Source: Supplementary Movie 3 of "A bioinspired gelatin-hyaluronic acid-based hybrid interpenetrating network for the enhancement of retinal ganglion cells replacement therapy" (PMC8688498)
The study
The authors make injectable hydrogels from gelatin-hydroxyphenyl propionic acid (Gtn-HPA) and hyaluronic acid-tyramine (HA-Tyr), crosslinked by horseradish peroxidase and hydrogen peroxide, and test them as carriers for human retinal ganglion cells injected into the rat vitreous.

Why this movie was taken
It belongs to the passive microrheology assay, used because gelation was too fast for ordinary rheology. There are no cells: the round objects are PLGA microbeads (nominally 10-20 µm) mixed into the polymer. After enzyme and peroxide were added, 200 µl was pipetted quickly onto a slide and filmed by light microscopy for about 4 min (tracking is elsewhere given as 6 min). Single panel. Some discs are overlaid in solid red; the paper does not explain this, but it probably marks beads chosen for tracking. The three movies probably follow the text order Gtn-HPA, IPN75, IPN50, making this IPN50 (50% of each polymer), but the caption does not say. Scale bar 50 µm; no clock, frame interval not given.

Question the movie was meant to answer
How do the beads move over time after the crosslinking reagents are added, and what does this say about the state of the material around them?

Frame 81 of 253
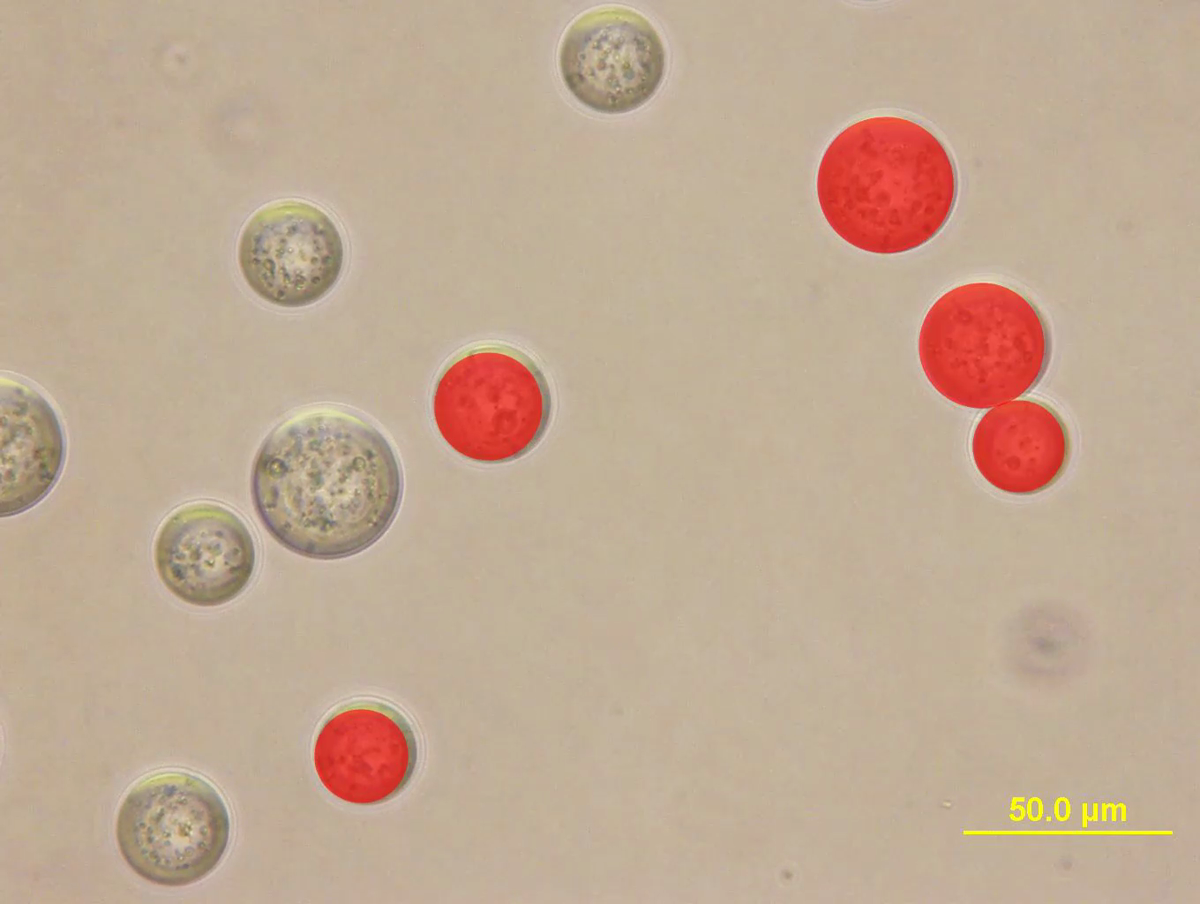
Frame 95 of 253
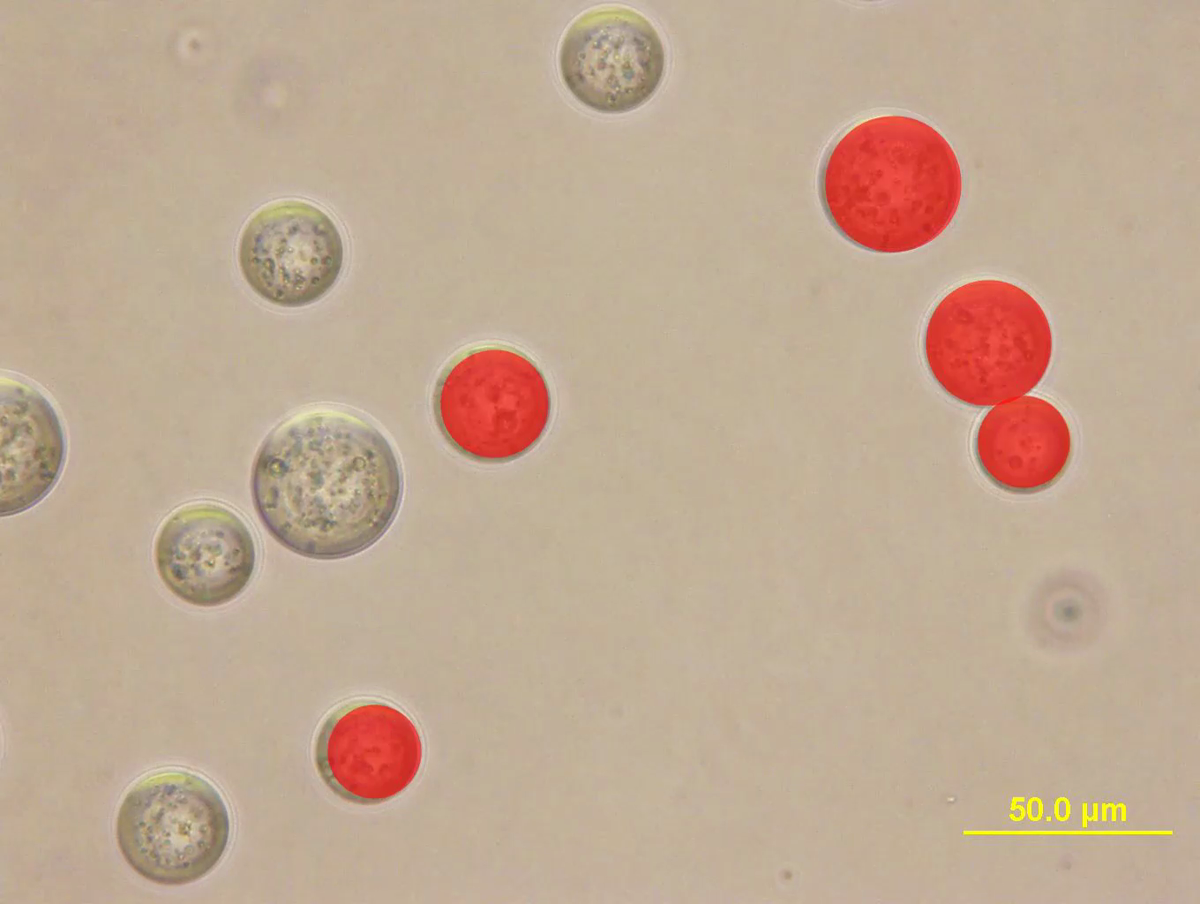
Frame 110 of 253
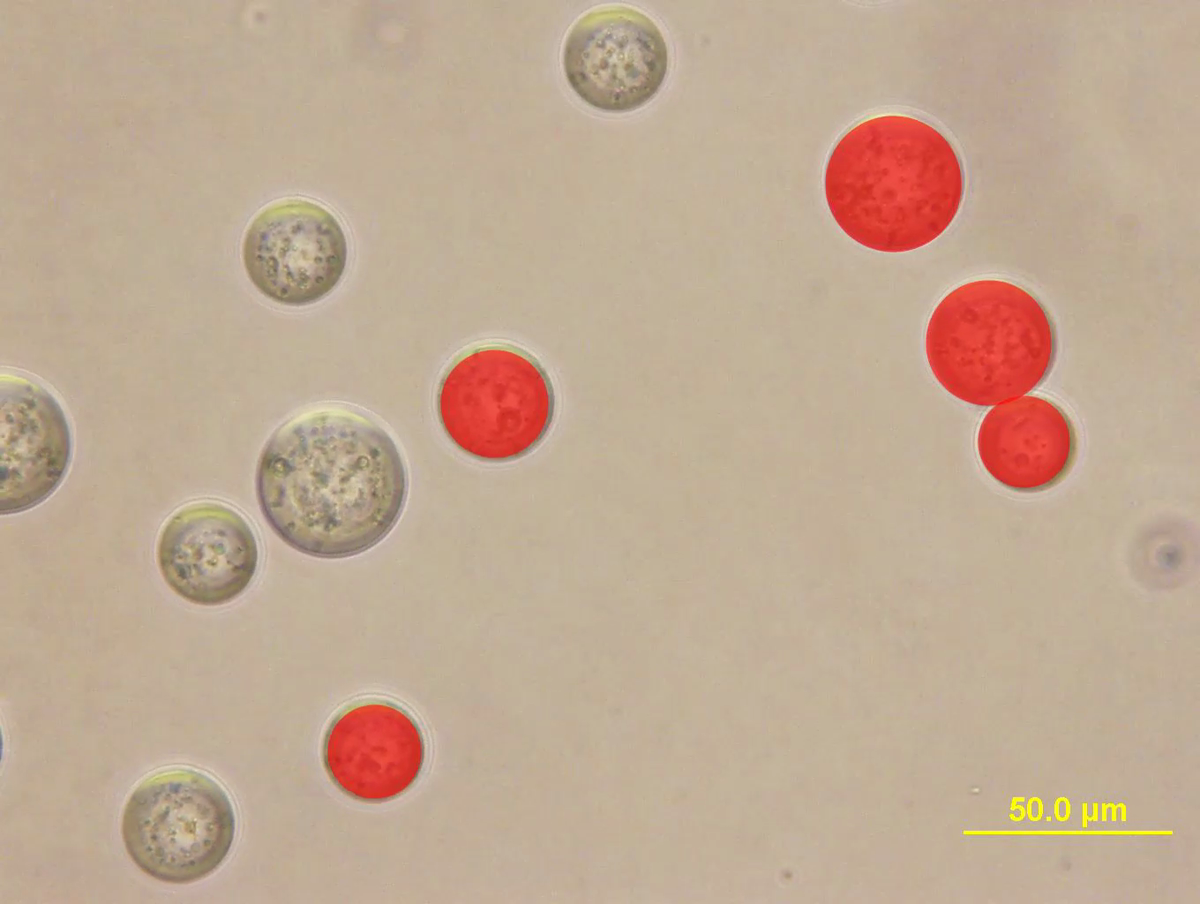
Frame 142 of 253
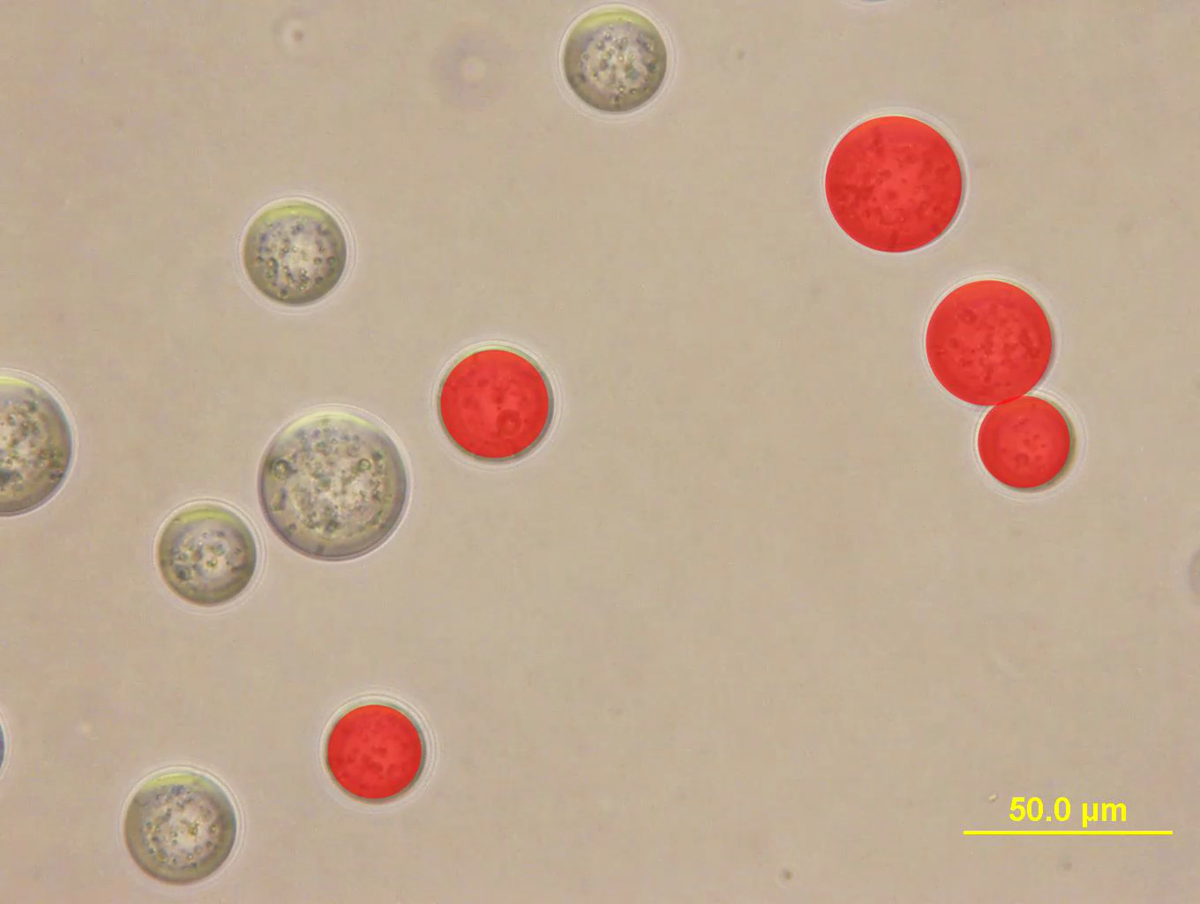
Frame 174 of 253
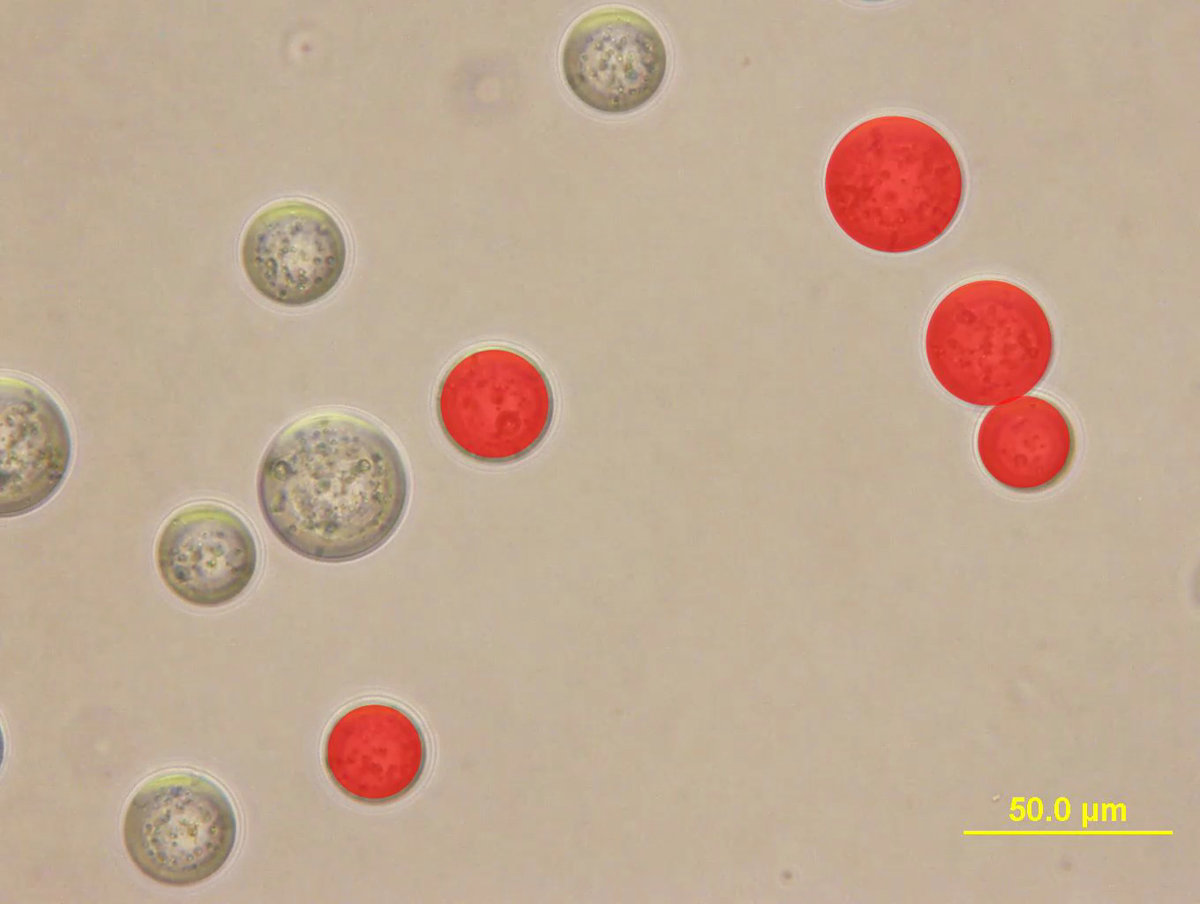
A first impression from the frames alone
Only the last throw is undone: possible onset of elastic memory. Seen: these bodies are thrown back by about 8 and 4 µm near frame 133 and return along nearly the same line, slowing, to within about 0.6 µm of their earlier places by about frame 147. The earlier throws near frames 68, 97 and 108 were not undone in this way. Inference: repeated accidental disturbances may act as a crude recoil test, with the material changing from yielding to recoverable between about frames 110 and 133. A liquid drop regaining its shape, or a slide knocked and returned, could look similar.

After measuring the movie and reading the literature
Setting gel springs back after accidental jolts
In two of three movies of setting gels, beads pushed sideways by an accidental jolt crept most of the way back, but beads had also partly returned after earlier jolts, so the movies do not show when the gel became springy.

The movie shows polymer beads in a drop of setting hydrogel. The first reader saw two blurred bodies thrown near frame 133 and back by 147, and proposed that the material had just become elastic.

The claim that this throw alone was undone fails. Floor beads also moved partly back after 4 of 6 earlier throws, and the two upper bodies after 2 of 6. The clearest is at 116-117, where about 80% was reversed in the next frame. Only 67-71 shows no return in anything tracked; 107-108 was probably pushed again. Pushes overlap and drift continues, so these cannot be lined up into growing elasticity.

The throw and return themselves are real. The small body moves 4.1 µm and the large one 8.0 µm; both return, slowing, to about 0.4 and 0.5 µm from their starts at frame 147. Five of five unmarked floor beads recover 50-75%. Grading from floor to far out of focus indicates shear of the material; a slide knocked and replaced would have carried everything equally. Focus and brightness did not change.

It is not a clean recoil either. The bodies pass their old place and end 5 and 10 µm beyond, the way they were already drifting, and 3 of 5 floor beads lose recovery again by frame 162.

Movie 2 is better evidence. After a quiet stretch, one jolt at 167-169 shifts five larger beads by 0.6-0.8 µm, and all five recover 74-84% by frame 200, although a loose clump does not return. Movie 1 has no comparable jolt. So a slowing return is seen in 2 of 3 movies.

Its cause is untested. I favour stored stress in the polymer, about 50%. A thick open drop regaining its shape, or in Movie 3 a new push or resumed drift, remain possible. Viscoelastic liquids recoil too, so recoil would not mark gelation. There is no peroxide-free control and no usable clock: Methods say about 4 min, the supplement 90 s at x10.

In the parts read, the paper reports none of this; it treats motion as Brownian and fits a smooth decay from near 10 µm². By inference, a 25 µm sphere even in water would give about 0.1 µm² over 2 s, if that is the lag, so flow may dominate early values.

Test: small measured displacements in a sealed chamber, with and without peroxide, plotting recovered fraction against time since mixing.

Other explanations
Surface tension and gravity restoring an open 200 µl drop, slowed by a thick liquid: about 22%. For: open drop, continuing flow, similar time constants in both movies. Against: 16-26% left unrecovered in the 5 larger Movie 2 beads at frame 200. Untested.

A second push or resumed drift carrying bodies back: about 22% for Movie 3. For: same drift direction before and after, overshoot by 5-10 µm, several pushes. Against: the slowing return; the Movie 2 repeat with little drift.

Rigid slide or stage move and return: under 3%. Against: unequal simultaneous displacement. A knocked slide may still be what started the shear.

Focus, exposure, splice or tracking error: under 3%. Against: stable rings and brightness, views before and after, focused beads moving in the same frames. Frame 133 is blended, so time may be compressed there.

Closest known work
PMC10575873 (opened in part), nearest: probes dragged through a viscoelastic fluid and released recoil with double-exponential dynamics. Same: slow reverse motion from stored stress. Differs: controlled drag of a probe in a non-gelling fluid. Left as new: accidental whole-sample shear and return in a setting gelatin-hyaluronan drop, 2 of 3 movies.

PMC6517517 (opened in part): particle tracking through gelation, gel point by time-cure superposition. Same aim; the passages found deal with thermal motion and none mentions recoil.

PMC8306092 (not opened; opening seen): model of peroxidase gelation of tyramine-hyaluronan. Same chemistry, no beads in the part seen.

PMC8688498 (source paper, opened): same movies, no recoil reported.

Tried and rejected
Rigid stage move: rejected, graded displacement. Refocus or exposure change: rejected. Recovery against frame number as an onset curve: rejected, does not rise cleanly and bodies disagree with floor beads. Static specks as slide reference: in Movie 3 uninformative; in Movie 2 two stay within 0.03 µm but could be on the optics. Far-defocused body in Movie 2: lost at the jolt, match about 0.55. Single-bead fits in Movie 3: time constants scatter from 1 to 19 frames, not used. Fits in a check were cut off and redone in a check. My first draft omitted the 80-82 throw from its list and said 118-122 was not undone at all; floor beads did return partly.

